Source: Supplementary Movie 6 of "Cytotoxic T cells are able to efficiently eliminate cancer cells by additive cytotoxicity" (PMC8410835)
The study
The authors film cytotoxic T lymphocytes (CTL) meeting tumour cells that carry the antigen they recognise, in 3D culture and in living mice, and follow the outcome of individual contacts.

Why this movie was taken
It is part of the in vivo work. B16F10 mouse melanoma cells expressing the OVA peptide were implanted in the deep dermis of C57BL/6J mice carrying a dorsal skin-fold window; activated OVA-specific OT1 CTL were injected intravenously three days later. Intravital multiphoton microscopy of an anaesthetised mouse, in a zone where tumour cells invade the tissue. Red: tumour nuclei (H2B-mCherry), used to judge nuclear state. Yellow: OT1 CTL (dsRed2; the printed legend uses green lettering). Blue: perfused blood vessels (AlexaFluor750-dextran). Cyan: collagen fibres (second harmonic signal). Single panel; printed labels name two invasion strands, and arrowheads are the authors' marks on tumour nuclei. About 2 min per frame; clock in hours:min, 00:00 to 04:12. Field about 220 x 170 µm; scale bar 50 µm.

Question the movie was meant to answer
How do CTL move around and contact invading tumour cells, and what happens to the tumour nuclei over time?

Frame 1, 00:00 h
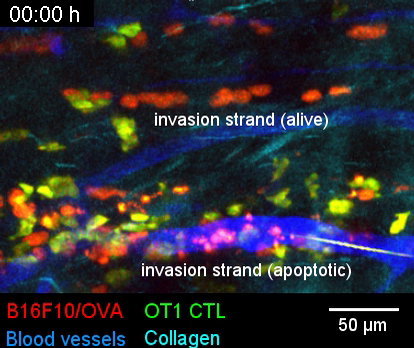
B16F10 melanoma cells are invading the mouse dermis in strands alongside blood vessels and collagen, where OT1 CTL that entered from the circulation are meeting them. OT1 receptors recognise the OVA peptide on MHC class I. From other work, a recognising CTL slows, forms a synapse and releases perforin and granzymes; sublethal hits from successive contacts can add up before the target dies. H2B-mCherry marks chromatin, so a smooth nucleus suggests a living cell and a fragmented one suggests apoptosis, but granule release and antigen recognition are not reported. The movie asks how CTL movement and contacts relate to nuclear fate.

The two strands are already in different states. The upper strand keeps smooth, elongated nuclei in single file, with CTL clustered mainly at one end. Along the large perfused vessel, many nuclei have broken into small, bright globules, with CTL crowded among them, though some larger nuclei remain. The fragments overlapping the vessel probably lie above or below it. Killing therefore probably began before filming, and unevenly, perhaps because CTL accumulated here first; one frame cannot establish cause. CTL shapes range from elongated or lobed, suggesting migration, to compact, which may mean arrest at a target.

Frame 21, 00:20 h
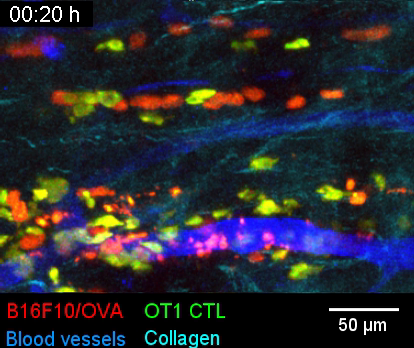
The CTL are patrolling rather than all stopping at the first tumour cell they meet, and the upper strand is tolerating their contacts so far. One CTL, if it is the same cell throughout, glides along this strand from nucleus to nucleus at about 5 µm/min, then slows to about 2 µm/min as it reaches the middle. Another passes along the topmost row of nuclei at 5-7 µm/min. The strand probably offers a track between collagen fibres, which would let one CTL sample several targets in turn. A third CTL does the opposite: with a short trailing tail, it stays close beside one top-row nucleus throughout, probably in contact, and that nucleus stays smooth. More CTL now sit at the upper strand's left end, yet its nuclei also remain smooth: either no lethal hit has been delivered, or damage has not yet reached chromatin.

Along the large vessel, the nuclear fragments persist and some lie more scattered, consistent with continuing breakdown of cells already dying. CTL still crowd there. A large dsRed2-positive body rounds into a smooth sphere about 18 µm across and holds its place until 00:18, so it may be a CTL about to divide, a tight cluster or a phagocyte.

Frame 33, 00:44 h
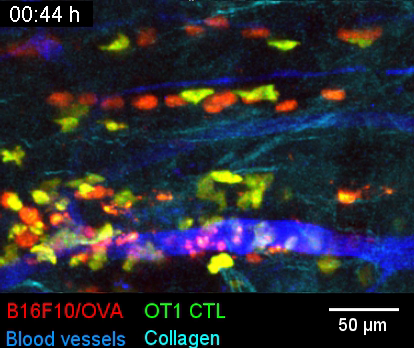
The CTL are revisiting targets in both directions, and contact with the upper strand still hasn't led to visible nuclear breakdown. The slowing CTL noted earlier apparently reversed rather than arrested; it then headed forward again, and two CTL now travel the strand at about 3-4 µm/min. They uncover left-end nuclei that stay smooth after at least 20 minutes of CTL presence. Sublethal damage could still be accumulating unseen. In the top row one CTL seems to turn back at 6-8 µm/min, while another lingers beside an intact nucleus, changing shape.

Near the large vessel, CTL gather into a loose cluster above its wall, and another arrives below and compacts beside fragments. Local cues such as chemokines or debris may retain them, but neither is labelled. The large sphere broadens and by 00:22-00:24 becomes two adjoining round cells about 13 µm across, each with somewhat under half its volume. It was probably a dividing CTL rather than a phagocyte, though two overlapping CTL that part would look similar. Farther along, two bright nuclear bodies become one irregular mass with small fragments after the adjacent CTL leaves, consistent with late apoptosis.

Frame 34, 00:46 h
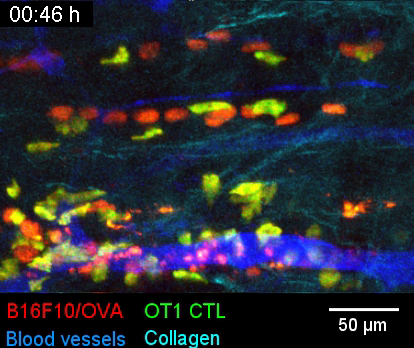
Most CTL keep moving rather than holding stable contacts; the whole tissue drifts about 10 µm here, so motion is judged against neighbouring nuclei. The two CTL on the upper strand advance together at about 3-4 µm/min, one stretched along its nuclei and the other rounder, and every nucleus they touch stays smooth. In the top row, a CTL turns toward an intact nucleus at about 5 µm/min and reaches its flank.

Near the large vessel, a CTL that overlapped a nuclear fragment apparently slides to the upper wall, leaving the fragment behind. The compact CTL below the vessel seems to elongate and leave at roughly 12 µm/min, if it is the same cell, so its compaction was probably a brief pause rather than lasting arrest. The loose cluster also rearranges, with one CTL now standing apart.

The dying nucleus farther along breaks from a compact mass into several lumps without an adjacent CTL, suggesting that apoptosis, once triggered, proceeds without continued contact.

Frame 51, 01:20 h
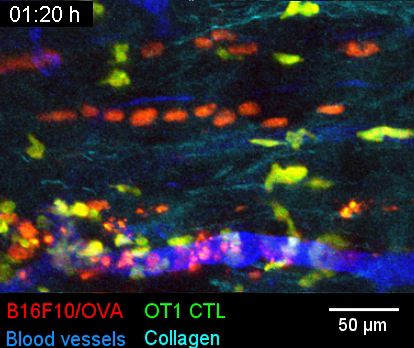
The CTL abandon the upper strand without visibly killing any of its cells. The two travelling CTL first come together between nuclei. One then slips through the row, and the other bends into a hook around a nucleus before passing below about ten minutes later. Both go on along the neighbouring vessel and collagen at roughly 4-5 µm/min. Such bending suggests CTL deform to fit existing gaps, with collagen and the vessel probably guiding them. All ten nuclei of the strand, now free of CTL, remain smooth, so the contacts were either non-lethal or left damage that chromatin does not yet show. In the top row, the CTL that has stayed beside one nucleus since 00:00 is still there at 01:18, and the nucleus remains whole, so even a stay of over an hour need not kill visibly.

Above the large vessel, the loose CTL cluster disperses as its members move on, so retention there was temporary. Nearby, a CTL presses on the end of a long nucleus from about 01:12; by 01:18 its visible part has shortened from about 26 to 16 µm without fragmenting, through squeezing, overlap or early damage. The dying nucleus farther along condenses into a few rounded globules. A CTL apparently overlaps it briefly and leaves, long after fragmentation began, so that visit cannot have started the death.

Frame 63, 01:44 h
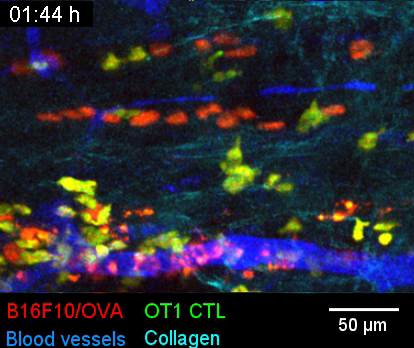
The CTL have sped up and returned to the upper strand, so leaving it was only temporary. If identities hold, the lobed CTL from the neighbouring vessel re-enters between nuclei at about 8-10 µm/min and leaves the row by 01:32, while its partner races back along collagen. Another then enters from the left end at a similar speed, and a further one reaches the isolated right-hand nucleus by 01:44. Such brief visits look more like scanning than stable killing synapses. One mid-strand nucleus becomes notched and lobed as CTL pass nearby, probably from squeezing or a slight focal shift, but none fragments.

In the top row, the rightmost nucleus rounds and becomes coarser after a CTL passes; early damage and mitotic condensation both remain possible.

Between the strands, CTL cluster together, creeping at 1-2 µm/min without a visible tumour nucleus. Near the large vessel, CTL pack around a remaining nucleus, while the already-dying one farther along strings out into debris.

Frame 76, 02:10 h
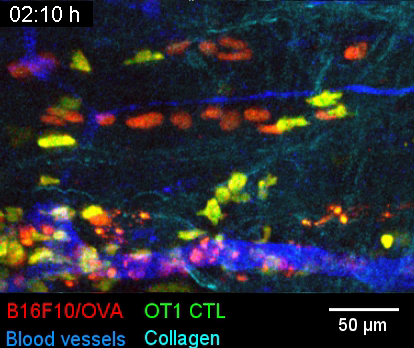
The CTL keep sampling the upper strand without visibly killing it. If it is the same cell throughout, one travels nearly the whole row along its neighbouring vessel at about 5 µm/min, pausing little, and joins others at the right end. There a CTL leaves the isolated nucleus, returns by 01:56 and stays nearby for some ten minutes. The touched nuclei remain smooth, so even repeated contact has not yet been visibly lethal. New CTL arrive at the left end, where nuclei now overlap, through displacement or a focal shift. In the top row, the rightmost nucleus stays round and coarse until 02:00, then lengthens into two lobes by 02:08, through mitosis or a simple shape change.

Beside the large vessel, CTL wrap a remaining nucleus. Most then move off, but at least one stays pressed against it for the full 26 minutes, if it is the same cell. This suggests a more stable synapse, although the nucleus stays whole amid older debris.

Between the strands, part of the CTL cluster forms one smooth ovoid about 18 µm across by 01:50, which becomes two adjoining round cells of about 13 µm by 02:06-02:08. Division fits, but two overlapping CTL could also separate this way. Farther along, one bright, round CTL stays put without a visible target nucleus, perhaps arrested or dying.

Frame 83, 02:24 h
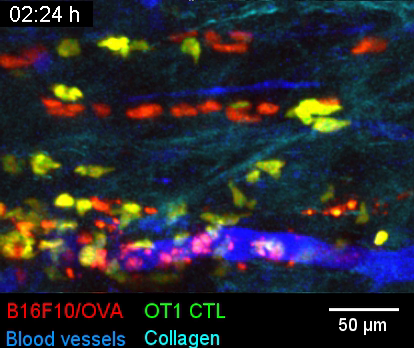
The CTL are still searching quickly, and the upper strand's nuclei remain whole. One CTL glides about 120 µm from the strand's left end, parallel to the row, at roughly 10 µm/min. It stretches into a spindle along the neighbouring collagen before turning onto the strand at 02:22, so it probably bypasses several targets along an open tissue track. At the right end, CTL leave the isolated nucleus smooth by 02:20. Two large CTL cover it again at 02:24, though the focal plane also shifts then, so arrivals in that step are uncertain.

Beside the large vessel, the nucleus held by a CTL turns from oval to stretched and ragged while the CTL slides along its edge. This could be compression or the start of apoptosis.

The rightmost top-row nucleus has become a bright body joined to a dimmer one, elongated but not fragmented. This weakens the case for apoptosis; overlapping daughter nuclei after mitosis, or one bent nucleus, both remain possible. Between the strands, CTL regroup and then disperse, whereas the round CTL farther along barely moves, still consistent with arrest or death.

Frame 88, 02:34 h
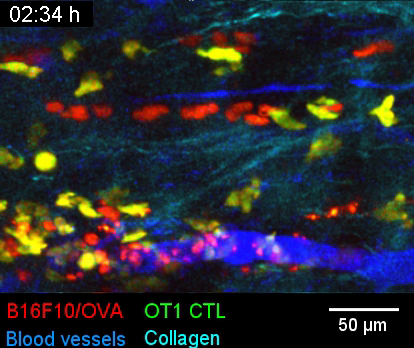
The CTL are redistributing between search and contact, and the upper strand shows its first lasting nuclear change. At its right end, the CTL group separates: one advances beyond the isolated nucleus at about 6 µm/min, and a third hugs the isolated nucleus, which stays smooth. A small CTL slips past the neighbouring nucleus by 02:28. By 02:30 that nucleus has a dark centre inside a brighter rim, and it is still hollowed at 02:34 as another CTL curves back onto its edge. Chromatin gathered at the rim fits early apoptosis, though indentation by a CTL isn't excluded. In the top row, a CTL lingers for about four minutes, then runs at about 12 µm/min to intact nuclei.

The round CTL I thought arrested or dying beside the large vessel is alive: it extends irregular protrusions and moves along the vessel at about 11 µm/min, so its rounding was a pause.

Between the strands, another CTL becomes a smooth sphere and holds position for about eight minutes without a visible target nucleus. Pausing, division or death could explain this. The ragged nucleus near the large vessel remains flanked by CTL, its fate unresolved.

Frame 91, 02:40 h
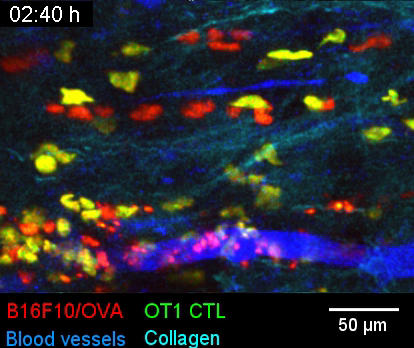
The CTL are switching quickly between travel and contact, now around a tumour nucleus that is already changing. One CTL leaves the top-left nucleus at about 10-12 µm/min, then slows to about 2 µm/min on reaching the upper strand's left end, as expected if it meets antigen or a tight gap. At the strand's right end, one of the CTL around the isolated nucleus moves away while another compacts against its side. A neighbouring CTL slides back and drapes over the hollowed nucleus, hiding it. The elongated nucleus just below shortens and rounds by 02:38-02:40, which may be early damage or pressure from its neighbours. The rest of the row stays smooth.

In the top row, two CTL depart one behind the other, the rear one accelerating from about 4 to 12 µm/min and uncovering intact nuclei.

Below the strand, an apparently single large CTL separates into two that run in opposite directions along collagen. They were probably overlapping cells; division isn't excluded, but no mitotic stage was seen.

The spherical CTL has neither divided nor broken up, though neighbours now gather around it. Near the large vessel, the ragged nucleus rounds into one compact body by 02:38, so its raggedness was probably pressure from CTL rather than breakup.

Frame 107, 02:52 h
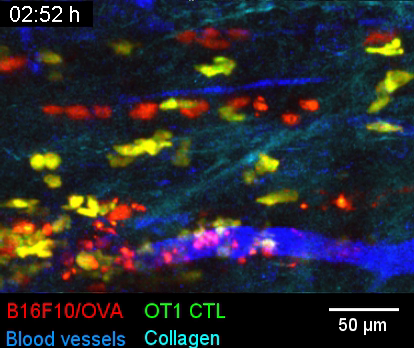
Apoptosis-like change now covers the upper strand's right end, among the tumour cells CTL visited most. The draped CTL has moved off by 02:44 and exposes the hollowed nucleus as a rim around a dark centre, with a detached fragment beside it. A second CTL comes from the isolated nucleus, crosses the hollowed one at 02:46-02:48 and moves on; the rim looks divided into clumps at 02:52. The two nuclei to its right, also marked by the authors, have rounded from their earlier elongated shape, and one has a dark centre, so they may be following. They sit 10-20 µm from their earlier places, perhaps as their cells shrink or retract. Their area has hardly changed, so they have rounded more than condensed. Breakdown after hours of tolerated visits fits accumulating sublethal damage, although one late lethal hit is equally possible. The rest of the row stays smooth.

The spherical CTL elongates slightly, then becomes two equal, adjoining spheres by 02:50, about 11.5 µm across against 15 µm before, so each has roughly half the original volume. It was most likely in mitosis, not dying or arrested at a target, so CTL probably multiply within the tumour.

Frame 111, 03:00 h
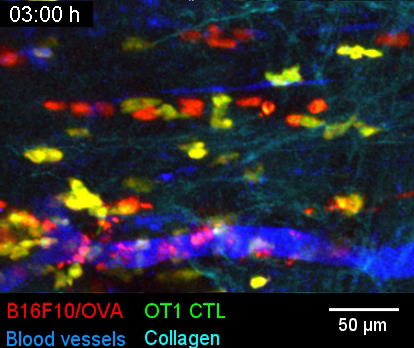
The dying cells at the upper strand's right end hold their apoptosis-like state without a CTL attached for most of this interval. The hollowed nucleus settles as a small, compact rim with one fragment beside it, rather than breaking up further. Its two neighbours stay rounded and bright. A CTL arrives from beyond the strand at roughly 10 µm/min, slows and presses against one of them by 03:00, after its nucleus had already changed.

Farther left, a broad CTL elongates across the row, apparently squeezing between nuclei that remain smooth.

Near the large vessel, a CTL crosses to long-fragmented debris at 8-9 µm/min, slows and covers it. Dead-cell remnants can therefore still detain CTL, perhaps through residual antigen. The nucleus that once looked ragged stays one rounded body as CTL pack together and overlap its edge, though depth also shifts at 03:00.

The two daughter-like CTL stay paired and become less spherical, supporting recent division.

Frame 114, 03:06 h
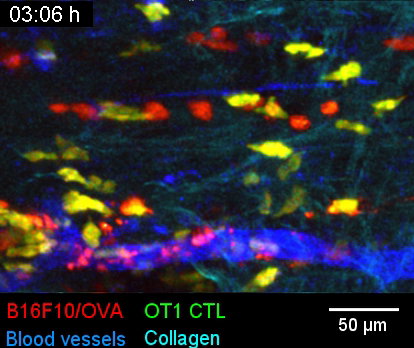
The CTL keep attending tumour cells that already look apoptotic. The one pressed against a rounded nucleus at the upper strand's right end slides over it, crosses the gap at about 4-5 µm/min and covers the hollowed nucleus by 03:06. The uncovered nucleus is compact and mottled but not shattered, while the isolated one stays rounded and bright without a CTL. Dying cells probably still display enough antigen or adhesion ligand to be scanned, though the strand's own track would also lead a CTL from one to the next. The CTL that squeezed across the row stretches along the vessel side, then slows over the next elongated nucleus, whose fate is unclear.

Elsewhere, search continues: two CTL pass in opposite directions near the thin vessel at about 7 µm/min, and another follows collagen at 9 µm/min. The packed group beside the ragged nucleus separates into individual CTL, yet its main mass persists. Farther along, a CTL remains on old debris. The daughter-like pair appears to separate, although dimming suggests a depth change.

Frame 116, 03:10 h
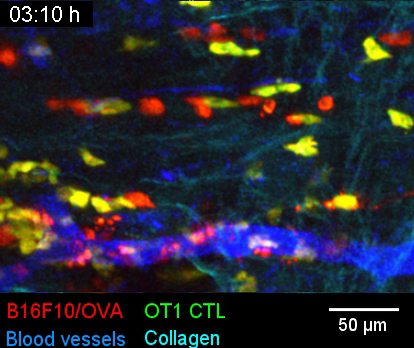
The CTL keep turning over on the upper strand: each stays for minutes, while its target's nuclear state persists or changes slowly. The CTL covering the hollowed nucleus probably slides off and accelerates from about 5 to 11 µm/min along the strand, leaving a condensed rim with fragments beside it. It stops over a wedge-shaped nucleus, now notched but smooth, more likely indented or overlapped than dying. The next CTL stretches away along the thin vessel at 6-7 µm/min, uncovering an elongated, intact nucleus and settling the fate I left open. Another crosses in at about 7 µm/min to reach the compact nucleus, which had flattened before contact. The isolated nucleus, without a CTL, shows a darker core, consistent with apoptotic chromatin condensation, though not proof of it.

Below, a CTL advances along collagen at about 6 µm/min behind a broad, fingered front with a tapered rear, as expected of amoeboid migration.

Near the large vessel, CTL line up against the ragged nucleus, whose main mass persists. On old debris farther along, one CTL stays put.

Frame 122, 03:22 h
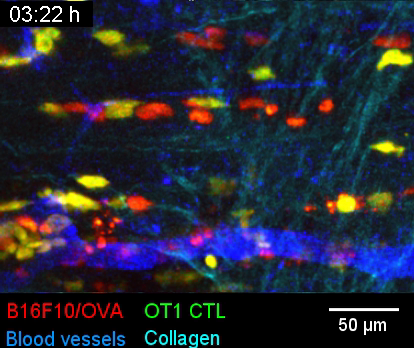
The CTL serially revisit the upper strand, including its apoptosis-like cells, but none of the nuclei visibly shatters. The CTL on the compact nucleus crosses to the hollowed one by 03:14, pauses there for about four minutes, then runs back along the row at roughly 8 µm/min to cover the notched nucleus. The hollowed nucleus is left as a smaller, more solid body beside its fragment, consistent with chromatin condensing further. The isolated nucleus is now about a third smaller than at 03:00, while the third marked nucleus keeps its size, so death is slow and still unproven there.

Not all contacts are brief. Near the strand's left end, where the thin vessel crosses the row, a CTL, apparently the same one since about 03:06, stays against a tumour nucleus and rounds up beside it to about 16 µm, as in a lasting synapse or before division. The CTL that was on the notched nucleus slows beside it.

The lobed CTL along the thin vessel passes the isolated nucleus and reaches a top-row nucleus, averaging 7 µm/min. The fingered CTL narrows into a spindle while crossing collagen, probably squeezing through a gap.

Near the large vessel, several CTL leave the once-ragged nucleus, exposed as a smooth oval. The CTL on old debris rounds up, as does another below the vessel; pausing, mitosis or death could explain either.

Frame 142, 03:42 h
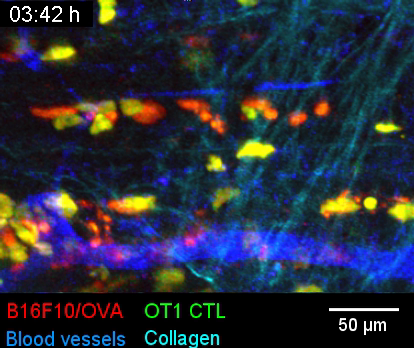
Apoptosis has probably spread to the middle of the upper strand: a tumour nucleus that was compact and intact at 03:22, just below one covered by a CTL, becomes lumpy by 03:24-03:26 and sheds a fragment by 03:28. Its chromatin is divided into pieces by 03:32, when the authors mark it, then lies in a chain of globules that persists to 03:42. The overlying CTL slides away as the breakup starts, so the death programme apparently runs on without it. This is the notched region I attributed to indentation; the notch may have been early damage. Repeated visits fit additive hits, but do not prove them. The adjacent large nucleus stays whole. At the right end, a CTL wedges beside the hollowed nucleus from 03:38.

Where the thin vessel crosses the row, the rounded CTL elongates at 03:32 and becomes two equal cells by 03:34, about 11 µm across against 16 µm before. It probably divided while still against a tumour nucleus, and both cells stay there as more CTL gather. On old debris, the spherical CTL likewise becomes two equal cells at 03:26-03:28, before a neighbour arrives at 03:34, which favours division.

The rounded CTL below the vessel bends and regains protrusions by 03:34, so it had only paused.

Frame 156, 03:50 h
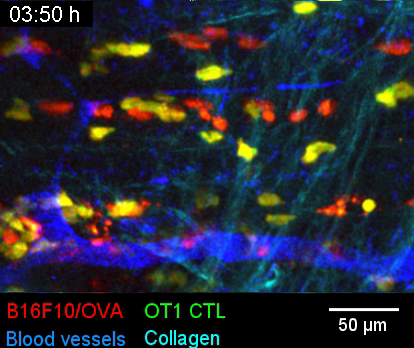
Nuclear damage has probably spread toward the left of the upper strand, to the tumour cell with the longest visible CTL contact there. The nucleus beside the thin vessel had CTL against it from about 03:06 and was buried under them at 03:42. It is irregular with prongs and small fragments by 03:46, marked by the authors at 03:48, and a small, notched body by 03:50. The CTL covering it move off: one drops below the row, another heads left past the end nucleus at about 4 µm/min, leaving it smooth, and the daughter-like pair apparently shifts onto the adjacent large nucleus. Here sustained contact, not only brief visits, preceded the damage, which then goes on after the CTL leave, though its onset was hidden. At least two CTL now stretch across the large nucleus, whose fate is obscured.

The mid-strand globules persist, and the right-end nuclei remain compact without shattering; one CTL stays wedged beside the hollowed one. The top-row nuclei return to focus smooth, so nearby CTL "arrivals" are partly a depth effect.

Near the large vessel, a CTL leaves long-fragmented debris at roughly 5-7 µm/min, so retention there was temporary; a small spherical CTL stays beside it.

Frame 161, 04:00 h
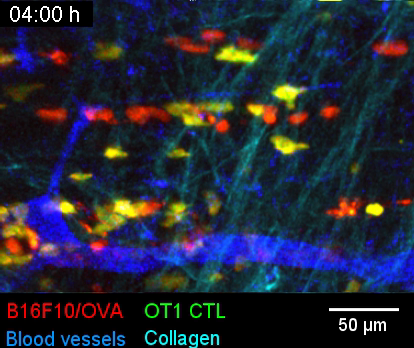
The CTL are massing on tumour cells whose nuclei have already broken up. The CTL stretched over the upper strand's large nucleus creep along the row at about 3 µm/min onto the mid-strand globules. They uncover that nucleus broad, bent and unbroken, perhaps overlapping a neighbour, so this contact hasn't visibly killed it. Dying cells may retain CTL through remaining antigen or adhesion; at the right end one CTL has stayed beside the hollowed nucleus since 03:38. The marked nucleus by the thin vessel shrinks to about half its earlier area, with faint fragments beside it at 03:52-03:58 and no CTL on it, which strengthens the case that it is dying.

Other CTL pass by: one runs about 75 µm along the thin vessel at 7-8 µm/min, past the compact right-end nuclei without stopping. Another covers a similar distance beneath the top row and slows beside nuclei that stay smooth. Below the strand, two CTL converge, briefly abut at 03:58 and part by 04:00, an encounter rather than a division.

Near the large vessel, CTL crowd over the once-ragged nucleus, which still shows at one side. The spherical CTL beside old debris briefly becomes pear-shaped, so it is probably alive.

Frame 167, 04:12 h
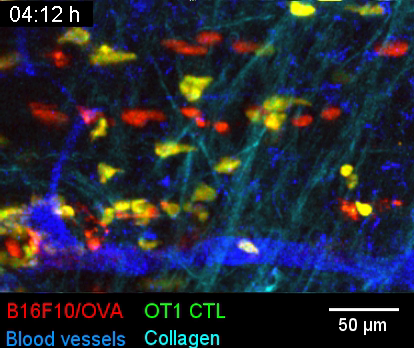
The CTL leave one dead tumour cell and gather on the next, so the mid-strand globules did not hold them for long. At least two stream along the upper strand at about 8 µm/min until 04:04, then slow and wrap the hollowed right-end nucleus by 04:06, staying compact around it to 04:12. They leave a chain of chromatin bodies that persists without a CTL, supporting completed apoptosis there. The nucleus by the thin vessel fades to a small, faint remnant while the adjacent large nucleus keeps its brightness and stays whole, so fading is local and fits death, though a depth change could add to it. The other two right-end nuclei stay compact without shattering.

Search continues around them: two CTL pass in opposite directions below the row at about 6-7 µm/min, and another runs about 90 µm from smooth top-row nuclei. The spherical CTL becomes teardrop-shaped and shifts onto the old debris, confirming that it is alive.

Near the large vessel, CTL now largely hide the once-ragged nucleus. The film thus ends with damage in only part of the strand, after hours of visits: consistent with additive hits, but not proof.

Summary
OT1 CTL behave mainly as serial, mobile scanners. They travel along melanoma strands, vessels and collagen at roughly 4-12 µm/min, changing shape to pass between cells, and slow for minutes at individual tumour cells. A few stay far longer. At 00:00 the strand by the large vessel is already largely apoptotic, with nuclei in globules and CTL crowded among them, so its killing began before filming. The upper strand has smooth nuclei and tolerates repeated visits for about two and a half hours. One right-end nucleus is hollowed from 02:30 and has a detached fragment by 02:44; two neighbours are rounded by 02:50. A mid-strand nucleus breaks up at 03:24-03:32 and stays as a chain of bodies to 04:12. A nucleus by the thin vessel, with CTL against it for some 40 minutes, is irregular from 03:46, then shrinks and fades. Other nuclei stay whole. Death may come from accumulated sublethal hits: other work supports targets needing several hits (PMC7386628) and infected cells dying more often after several CTL contacts (PMC7793284). Perforin, granzyme and signalling are not visible here.

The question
The movie answers it partly. CTL movement is clear: mostly brief, repeated and often shared contacts, with some long stays (00:00-01:18 in the top row, 01:44-02:10 beside the large vessel, 03:06-03:44 by the thin vessel). Nuclear fate is also visible: smooth at 00:00 and 01:44, hollowed or rounded at the right end by 02:50, fragmented in mid-strand by 03:32, with part of the strand still whole at 04:12. The mid-strand fragmentation is the most convincing death; the thin-vessel nucleus is likely, and the rounded right-end nuclei are less certain. Breakdown after many visits fits additive damage, but one late lethal hit fits too. Long contact did not predict fate: the top-row nucleus stayed whole, the thin-vessel one did not. Tissue drift, focal shifts and uncertain CTL identities prevent reliable contact counts for each target.

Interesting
CTL probably divide repeatedly inside the tumour. Smooth spheres become two equal, adjoining cells at 02:48-02:50 between the strands, 03:26-03:28 on old debris and 03:32-03:34 against a strand nucleus, each cell having roughly a third to half the earlier volume; events at 00:22-00:24 and 02:06-02:08 look similar but less clear. This would let the effector population grow locally. I am fairly confident, although no CTL chromosomes are visible. An H2B or cell-cycle reporter in CTL would test it.

CTL revisit nuclei that are already condensed or fragmented, at 03:00-03:06, 03:22 and 03:38-04:12. Dying cells may keep presenting antigen and so divert CTL from live targets, or the strand may simply guide traffic. Retention is visible but its cause is unknown. Compare dwell times on live and dead cells, with and without OVA, using calcium reporters in CTL.

Two right-end nuclei stay compact without shattering from 02:52 to 04:12; one has shrunk by about a third at 03:22, the other keeps its size. They may be dying slowly, or be damaged but able to recover; a depth change could also contribute. Confidence is low. Caspase and DNA-damage reporters, with longer 3D tracking, would separate these.

